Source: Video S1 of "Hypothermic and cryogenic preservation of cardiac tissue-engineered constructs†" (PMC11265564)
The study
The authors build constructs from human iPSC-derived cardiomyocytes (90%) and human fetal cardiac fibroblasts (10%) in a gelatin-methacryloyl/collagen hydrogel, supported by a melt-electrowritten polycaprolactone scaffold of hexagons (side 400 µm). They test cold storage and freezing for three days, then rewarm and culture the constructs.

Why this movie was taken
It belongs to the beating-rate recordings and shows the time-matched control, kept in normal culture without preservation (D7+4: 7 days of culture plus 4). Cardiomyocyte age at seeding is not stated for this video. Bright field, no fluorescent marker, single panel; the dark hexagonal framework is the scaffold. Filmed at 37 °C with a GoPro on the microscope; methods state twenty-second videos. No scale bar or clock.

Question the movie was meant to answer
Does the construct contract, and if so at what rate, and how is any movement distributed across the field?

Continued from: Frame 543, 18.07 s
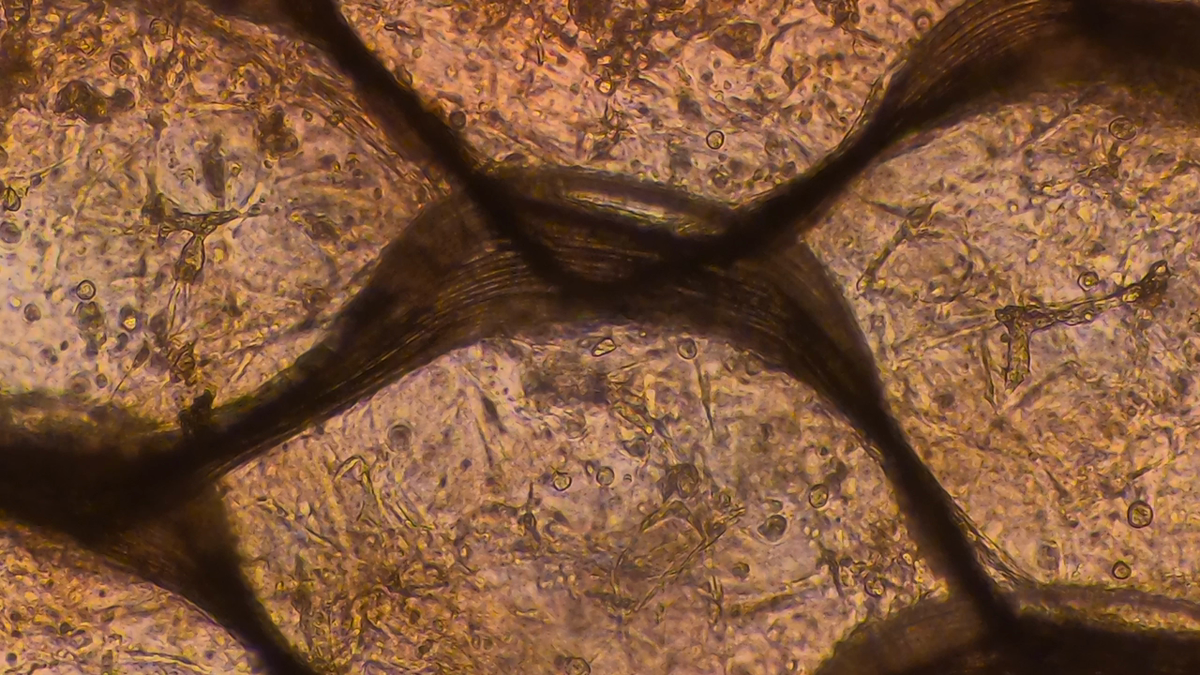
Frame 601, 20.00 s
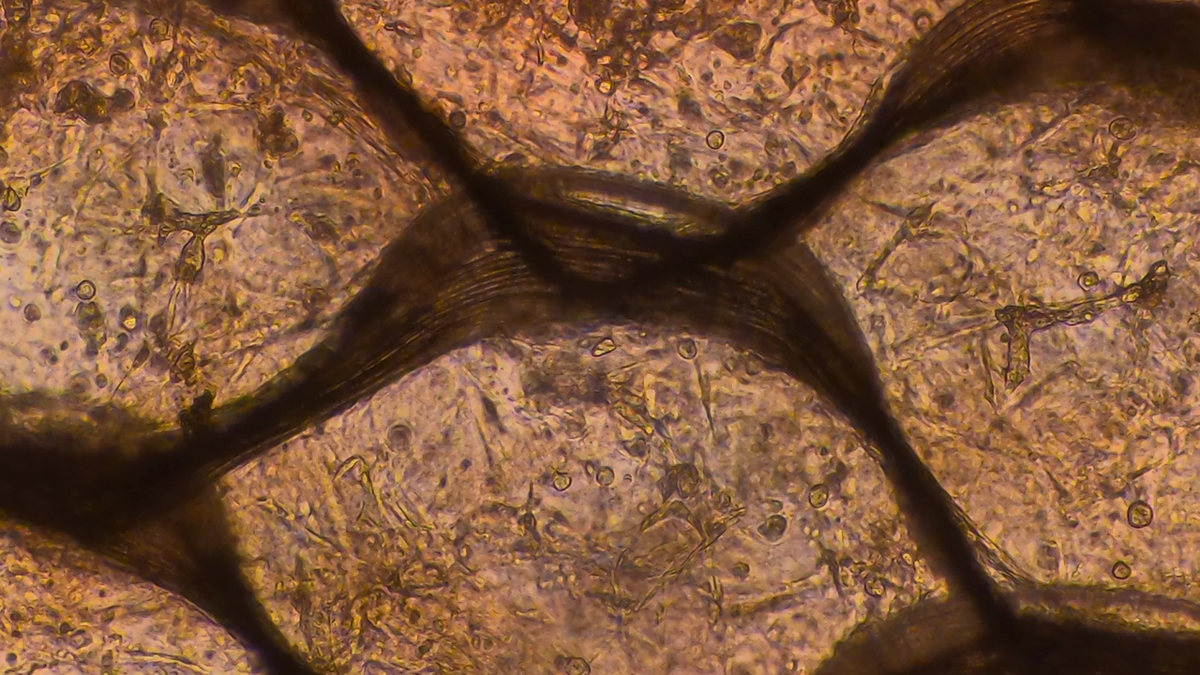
The movie ends on the same held image, with the left pore caught in contraction and the right strand at rest, so the final two seconds add no biology. The construct's behaviour has to be judged from the live part, up to about 11.7 s. There the left pore contracted ten times at about 48 beats per minute, the right-hand strand nine times at 49–50, and the clump in the upper pore ten times at about 51, each returning elastically to rest before the next pull.

This control field therefore contracts regularly at several sites. Their drifting delays argue against one impulse driving the whole field, and the central pore gave no clear movement of its own while neighbours beat. Whether the cells there are quiescent, few, or pulling almost isometrically cannot be told in bright field.

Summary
In engineered heart muscle like this, spontaneous action potentials release calcium and actomyosin pulls on the surrounding gel. This tissue beats regularly for as long as the recording is live, to about 11.7 s. Three sites contract. The left-hand strand pulls ten times, at about 0.16, 1.40, 2.61, 3.89, 5.12, 6.38, 7.63, 8.85, 10.09 and 11.35 s. The right-hand strand is already shortened in the first frame and shortens nine more times, from 1.05 to 10.72 s. A cell clump in the upper pore pulls ten times, from 0.36 to 10.99 s. On the left, the onset takes about 0.12 s, each pull lasts about 0.45 s and the gel springs back to the same place while the scaffold stays still, so the matrix deforms elastically.

The sites do not beat as one. Their delays drift steadily, which points to separate pacemaking groups with slightly different periods. After about 11.7 s the image is frozen, with the left side contracted and the right relaxed; the remaining 8 s say nothing about the cells.

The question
The construct does contract. The rate is about 48 beats per minute on the left (mean interval 1.24 s), 49–50 on the right (1.21 s) and 51 at the upper clump (1.18 s), each regular to within about 0.1 s. Counting beats over the full twenty seconds would roughly halve the rate, because the frozen part would be taken as rest.

Movement is local and small. The right strand's long arm shortens by about 2% and its short arm by about 3%, drawing in nearby cells; the left strand's crossbar shortens by about 1%. The central pore shows no movement above background at the beat frequency, and the scaffold node beside it is equally still. The two side pores are clearly out of phase: the left follows the right by 0.36 s at first and by 0.61 s at the end. The upper clump starts 0.2 s after the left and finishes about 0.35 s ahead of it.

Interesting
The sites have similar rates but slip past one another. I am fairly confident of the slip, because several landmarks at each strand agree, and a fixed conduction delay would not drift. The cause is open. Other work says that cardiomyocytes in contact come into step within tens of minutes, and that beating aggregates can entrain mechanically through a shared support (PMC8313529); neither link is strong enough here to lock these sites during 11 s. Fibroblast bridges slow propagation between cardiomyocyte networks (PMC3123623), so fibroblasts, gel or scaffold could isolate the groups. In the study's calcium recording of a time-matched control (Video S14), a pore and the visible parts of its neighbours brighten nearly together, so wider coupling is possible in these constructs. Calcium or voltage imaging of this wider field, connexin-43 staining, and pacing one pore while watching the next would test it.

The right-hand strand shortens along both arms, which favours a contractile, cell-covered cord over a passive marker that only tilts. I hold this with moderate confidence, as surrounding cells could also compress it. Staining for troponin, vimentin and collagen, or cutting one arm while tracking nearby gel, would separate these.

The central pore stays nearly still while neighbours beat. It may hold fewer cardiomyocytes, opposing cell directions may cancel their forces, or its cells may pull out of the focal plane. The difference in motion is clear, its cause is not; troponin staining and calcium imaging would help.

